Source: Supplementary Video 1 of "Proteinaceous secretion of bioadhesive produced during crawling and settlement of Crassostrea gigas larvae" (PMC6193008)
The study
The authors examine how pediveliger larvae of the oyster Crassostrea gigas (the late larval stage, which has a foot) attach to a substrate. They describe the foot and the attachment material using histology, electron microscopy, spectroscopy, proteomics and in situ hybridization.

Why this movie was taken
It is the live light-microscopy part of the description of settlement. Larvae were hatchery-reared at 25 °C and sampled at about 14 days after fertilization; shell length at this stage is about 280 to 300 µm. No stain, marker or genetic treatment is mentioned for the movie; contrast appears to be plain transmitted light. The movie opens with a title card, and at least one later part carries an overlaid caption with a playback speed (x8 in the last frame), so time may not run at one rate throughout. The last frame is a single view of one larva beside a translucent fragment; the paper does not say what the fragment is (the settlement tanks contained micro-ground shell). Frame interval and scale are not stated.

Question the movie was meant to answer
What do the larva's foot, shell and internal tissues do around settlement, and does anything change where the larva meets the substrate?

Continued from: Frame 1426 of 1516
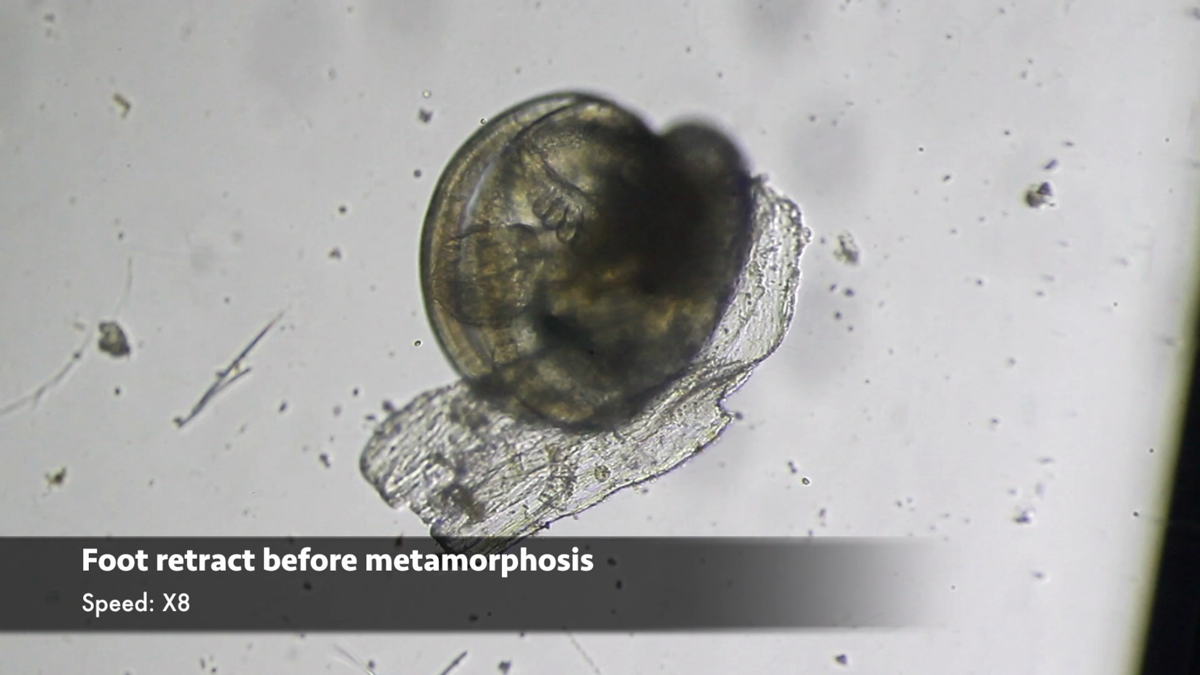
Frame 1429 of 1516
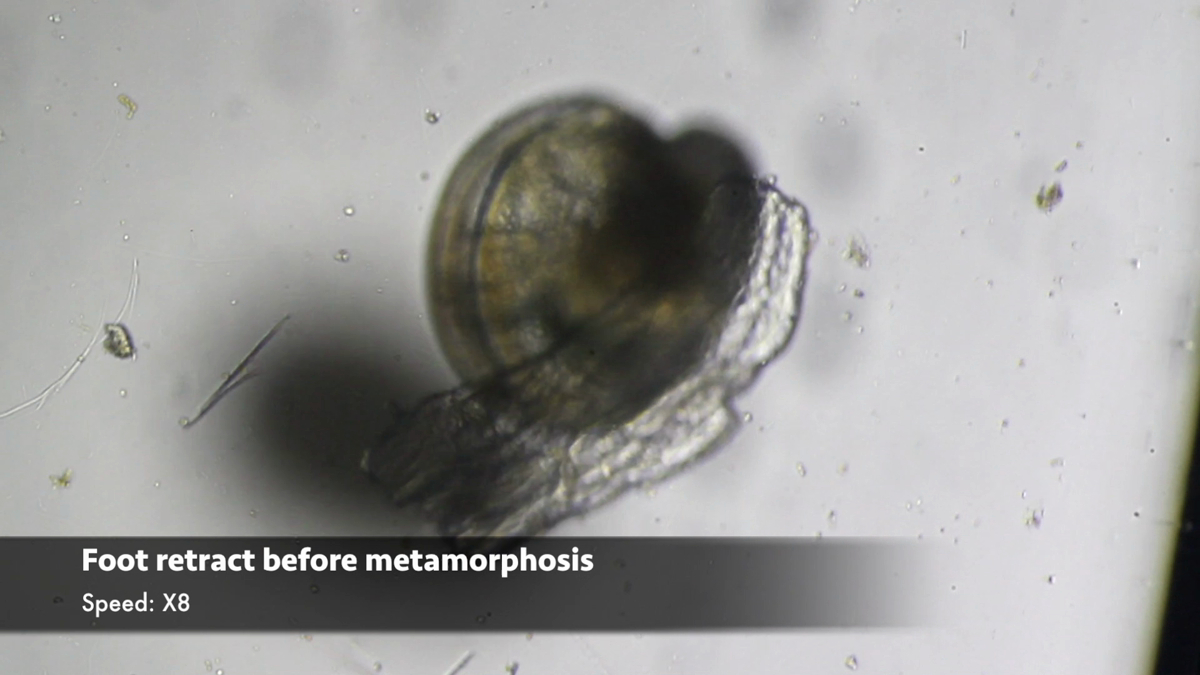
The larva keeps its foot housed between the valves, and nothing in its posture changes over these three frames. No tip or sliver reappears at the valve margin, so the pedal retractors are probably still holding the foot in. Focus has moved to another depth, which hides the looped, gill-like structures and the outline of the withdrawn foot. Their disappearance is therefore optical and not tissue breakdown, and the inner valve edge turning from pale to dark has the same cause.

The new depth does show more clearly that the fragment's edge runs across the shell, so larva and fragment overlap over a broad strip, though which lies on top is uncertain. No film or bead of cement is visible along that strip. Shell, fragment and nearby particles keep their relative positions, but so short a rest cannot show bonding.

A large, dark blur beside the fragment is probably another swimming larva overhead, and the resident shows no visible response.

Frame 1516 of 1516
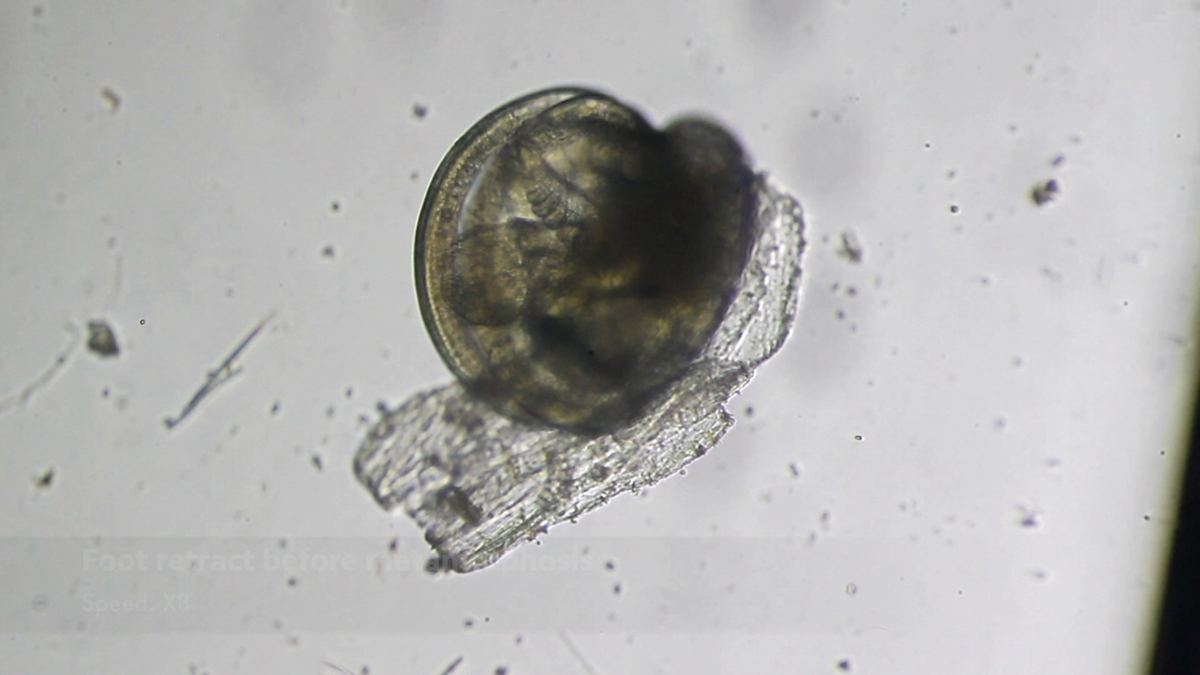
The larva ends the sequence with its foot still housed and its shell resting in place; no tip reappears at the valve margin, so the pedal retractors have probably kept it in. Focusing through the animal again resolves a rounded, streaked body beneath the valve, probably the folded foot, and a short row of bars beside the dark central tissues, which strengthens the gill-rudiment reading. Both look intact, so no metamorphic breakdown is visible.

The two ends of the fragment sharpen at different depths. Its free end near the gape comes into focus with the surrounding particles, while its edge toward the hinge comes into focus nearer the level of the shell's outline. If those particles lie on the floor, the fragment is tilted, with one end down and the other raised beside the shell. The larva could be leaning on it as well as lying over it, so which is on top stays open. Grains on the fragment are probably debris, and no cement film is evident at the contact.

Shell and fragment keep their positions, but nothing tests the bond. The movie therefore shows exploration by repeated foot strokes, rhythmic rocking, a dark bulge at the arrowed foot base and complete withdrawal; the nature of that bulge, cementation and metamorphosis itself rest on the authors' other evidence.

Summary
The oyster pediveliger tests a surface with a muscular, ciliated foot. Fluid pressure probably extends the foot and retractors pull it in; in oysters generally, gland secretions give reversible grip, then permanent cement. Frame interval is unstated, so times are frame numbers.

In the first sequence (frames 103–409, captioned 8x), the larva repeated a reach-and-withdraw stroke about every 27 frames, parting its valves each time the foot was fully in. It turned about half a circle, drew the fragment a short way toward its shell while the foot lay over it (286–304), then rolled while probing several sides. At captioned real speed (by 430 to about 1069), it rocked six times, about 60 frames apart, with foot tip and shell both moving. It then lengthened the foot until about 868, paused, and rolled its shell back. A dark, two-lobed body at the foot's base bulged past the valve margin (about 913–931), where the authors' arrow marks gland discharge.

In the last sequence (1099–1516, captioned 8x), the foot shortened in steps with pauses, helped by shell roll, and disappeared by about 1380. It probably lay folded and intact beneath the valve at 1516, with the shell resting across or against the fragment.

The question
The movie answers this partly. It clearly shows the foot and shell moving from crawling strokes (103–409) to rhythmic rocking (about 430–781), reaching (781–868) and full withdrawal (1099–1380). Internal tissues are only partly visible: lengthwise strands, probably muscle, enter the shell (868–1069), and bars that are probably gill rudiment appear late (1426, 1516). No tissue breakdown is seen.

At the contact, no film, thread or bead can be attributed to the larva. The dark bulge at the arrow is the only visible candidate for discharge, and it could equally be glandular tissue pushed out of the gape. Specks below it were uncovered by shell movement, having been seen in earlier rocks, and clear adhesive could go unseen. Bonding is untested at 1516, so cementation and metamorphosis remain unshown.

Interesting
First, the larva rocked with a steady rhythm before the arrowed event (about 430–781), its tip creeping out and being drawn in as the shell tipped away and back. If both captions are right, each rock took between a quarter and a third of the time of a crawling stroke. This could work secretory tissue against the surface, squeeze out gland contents or test grip. I am confident of the motion, not its purpose. Side-view imaging with a protein dye or suspended beads, and force measurement, could separate these, and would also show whether the bulge at 913–931 is tissue or secretion.

Second, the larva moved the fragment by about 7% of its shell length when its foot lay across it (286–304), but the fragment kept almost still as the foot withdrew at the end. Foot grip is the likeliest cause, and ciliary drag is possible. The larva also stayed beside this one fragment, which may offer a preferred texture or chemical cue, but one animal cannot rule out chance. Tracking loose and fixed fragments, and choice trials with clean, coated and inert ones, would test this.

Third, the larva showed no visible startle as several other larvae, probably swimming, passed overhead (1234–1339). Its last, faster withdrawal began as two more passed (1342–1348), so a response there cannot be excluded, though the foot was already creeping in. Real-time recording with controlled shadows and water pulses, comparing swimming and crawling larvae, would separate chance from response.

